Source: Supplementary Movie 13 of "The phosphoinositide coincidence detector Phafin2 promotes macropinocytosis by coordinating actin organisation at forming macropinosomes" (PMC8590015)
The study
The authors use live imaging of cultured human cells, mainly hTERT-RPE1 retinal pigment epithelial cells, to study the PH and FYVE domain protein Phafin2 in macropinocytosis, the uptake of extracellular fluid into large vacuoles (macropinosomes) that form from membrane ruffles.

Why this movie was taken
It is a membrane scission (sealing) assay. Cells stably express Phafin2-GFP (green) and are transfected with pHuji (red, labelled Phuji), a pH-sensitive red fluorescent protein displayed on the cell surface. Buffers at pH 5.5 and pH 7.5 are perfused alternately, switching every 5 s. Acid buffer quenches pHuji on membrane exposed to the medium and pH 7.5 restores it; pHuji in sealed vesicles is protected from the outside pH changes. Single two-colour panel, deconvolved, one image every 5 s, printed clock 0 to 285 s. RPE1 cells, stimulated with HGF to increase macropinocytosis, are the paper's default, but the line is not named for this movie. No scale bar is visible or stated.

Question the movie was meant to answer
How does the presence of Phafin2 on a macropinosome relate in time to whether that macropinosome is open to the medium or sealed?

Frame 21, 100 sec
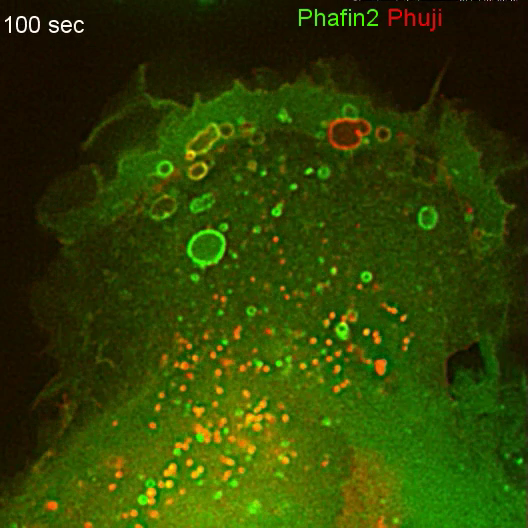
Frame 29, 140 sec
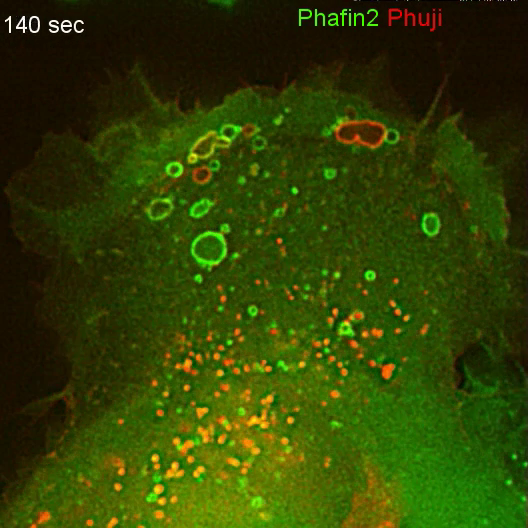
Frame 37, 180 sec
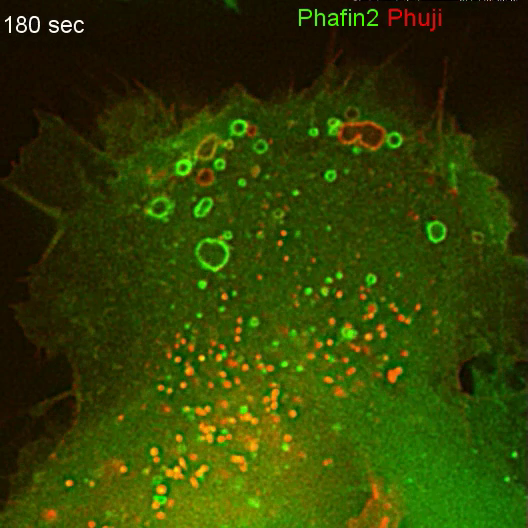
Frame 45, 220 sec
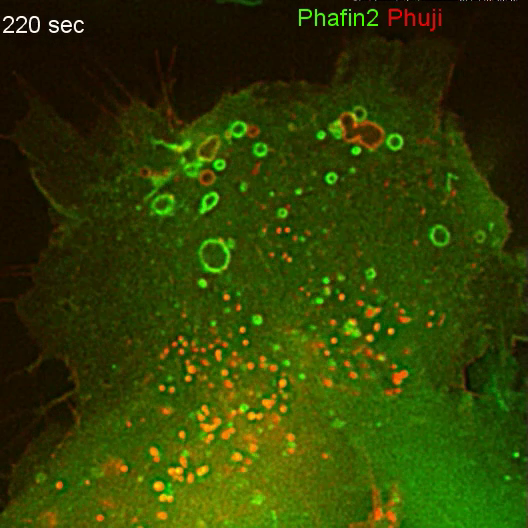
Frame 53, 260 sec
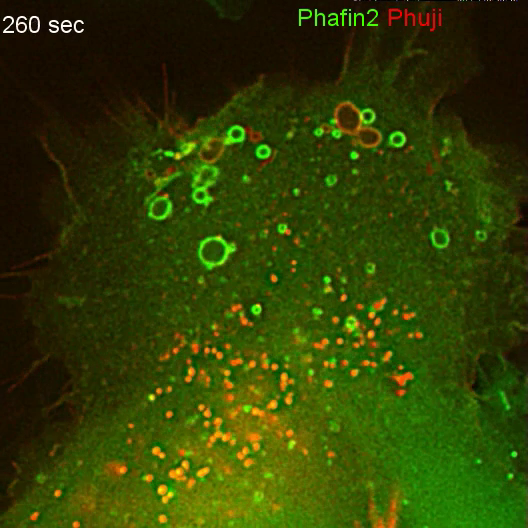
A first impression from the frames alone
The detached tubule fragment looks richer in Phafin2 than the parent it left. Seen: the side arm narrows, beads and separates by 180 s. The small fragment then looks increasingly Phafin2-rich through about 210 s, while the parent oval keeps pHuji and loses about half its Phafin2. Inference: fission may sort Phafin2-binding membrane into the tubule, so a vacuole could shed its first coat physically rather than only lose it by lipid turnover. Other work links Phafin2 to macropinosome tubulation; unequal partition of the coat at one fission would be a distinct point.

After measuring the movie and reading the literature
Pinched-off vesicle does not explain parent's coat loss
In the one pinching event followed, a side arm leaves a sealed drinking-vacuole slightly richer in the protein Phafin2 than its parent, but most of its later excess appears afterwards and reverses, and parent and arm lose Phafin2 together.

One fission event in one cell was followed; the mechanism was not tested, because there is no lipid probe, z-stack or fast imaging here.

The irregular vacuole near the leading edge is sealed: its pHuji persists in acid frames. It grows a side arm that beads and becomes a small vesicle. The bead is distinct by 175-180 s, but a faint red bridge lasts to about 200 s, so complete separation is only placed between 180 and 205 s.

The small product does look richer in Phafin2. With masks drawn on pHuji and acid frames only, the arm has 1.2-1.6 times the parent's ratio before separation and the fragment 1.39 times at 180 s (range 1.30-1.70), rising to 1.98 at 200 s. The early part is less secure: the background slopes, a green ring lies close, and a local-contrast ratio no longer separates arm from body at 170 s, 0.64 against 0.62.

Shedding as the main route of coat loss is not supported in this event. From 150 to 180 s green falls on the body by 30% and on the arm by 23%, both falling in 54 of 54 measurement settings, with whole-field green steady. The fragment carries 32% of the green and 24% of the red, so its departure would lower the parent's ratio by 9% (6-18), against about 28% observed. Partition may therefore contribute about a third, not nothing. The fragment's excess is mostly late and reversible: green goes 81, 88, 117, 122, 58, 116, 165 at 10 s steps while red stays 73-79. Some of this may be a Phafin2-positive, pHuji-poor neighbour: a separable dot is attached at 210 s and the last rise coincides with contact with a bright ring.

One comparison went partly against me. An adjacent ring loses its Phafin2 between 120 and 150 s, but a small touching vesicle brightens by about 42% of that loss. It was already present and keeps brightening after the ring is empty, yet transfer is not excluded. Movie 1 is a cleaner look-alike: satellite and ring green rise and fall together within 20 s, so neither stores the other's coat, although the satellite's red also drops. What looks like this satellite is in Fig. 1c.

The paper reports the burst after sealing, its loss and a turnover model; I found nothing on partition at fission. The nearest other paper, on Phafin2-JIP4 tubules, concerns the later phase.

Seen: unequal ratio, joint loss, reversal. Inferred: release by lipid turnover. Unresolved: the fragment's own pulse or overlap.

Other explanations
1) Fission sorts Phafin2-rich membrane and strips the parent. For: arm/parent 1.2-1.6 before separation; the adjacent ring with a brightening small vesicle looks compatible. Against: arm green falls with the body in 54/54 settings, partition gives 9% [6-18] of a roughly 28% ratio fall, reversal at 215-220 s. As main cause: 10%. As a modest contribution: 40%.
2) Unrelated Phafin2-positive, pHuji-poor vesicle overlapping or docked. For: a green spot on the neck side from 175-180 s, a separate dot at 210 s (R21 G94 v ring R54 G100), mobile green dots nearby. Against: the red-positive ring itself is green at 205-210 s and dims with the dot. Contributes to the late excess: 55%.
3) Focus alone: fragment red 75 and 74 at 210 and 220 s while green halves: 10%. Frame 44 is dimmer in both colours.
4) Background slope, chroma subsampling or small size: greener lamellipodium above, green ring by the early arm, equal local-contrast ratios at 170 s. Explains most of the pre-separation excess: 35%.

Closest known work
PMC8590015 (source, opened): same transient Phafin2 on sealed macropinosomes and release by lipid turnover; does not follow a fission product. PMC8325962 (opened by passages): Phafin2 recruits JIP4 to tubulating subdomains of early, PtdIns3P-rich macropinosomes; same Phafin2-tubule link, but JIP4 binds only in the second phase, and no fragment-to-parent Phafin2 ratio was found in passages read. PMC2576169 and PMC2966440 (SNX5, SNX-PX-BAR; not opened, abstracts only). Left as new: only the one-event ratio history of a fission product and its parent.

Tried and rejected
Disc-based fragment ratio: sensitive to the neighbouring green ring and dot; replaced by red-defined masks. Single-setting mass balance, which gave a 6% partition effect: replaced by 54 settings, 9% [6-18]. Adjacent ring as a no-fission control: withdrawn as clean after a check. Bleaching: excluded by stable whole-field green. 180 s as exact scission time: red bridge persists. Large red vacuole as a second test: first views misplaced, then too little Phafin2. Four searches, titles and abstracts only, gave no report of unequal Phafin2 partition.

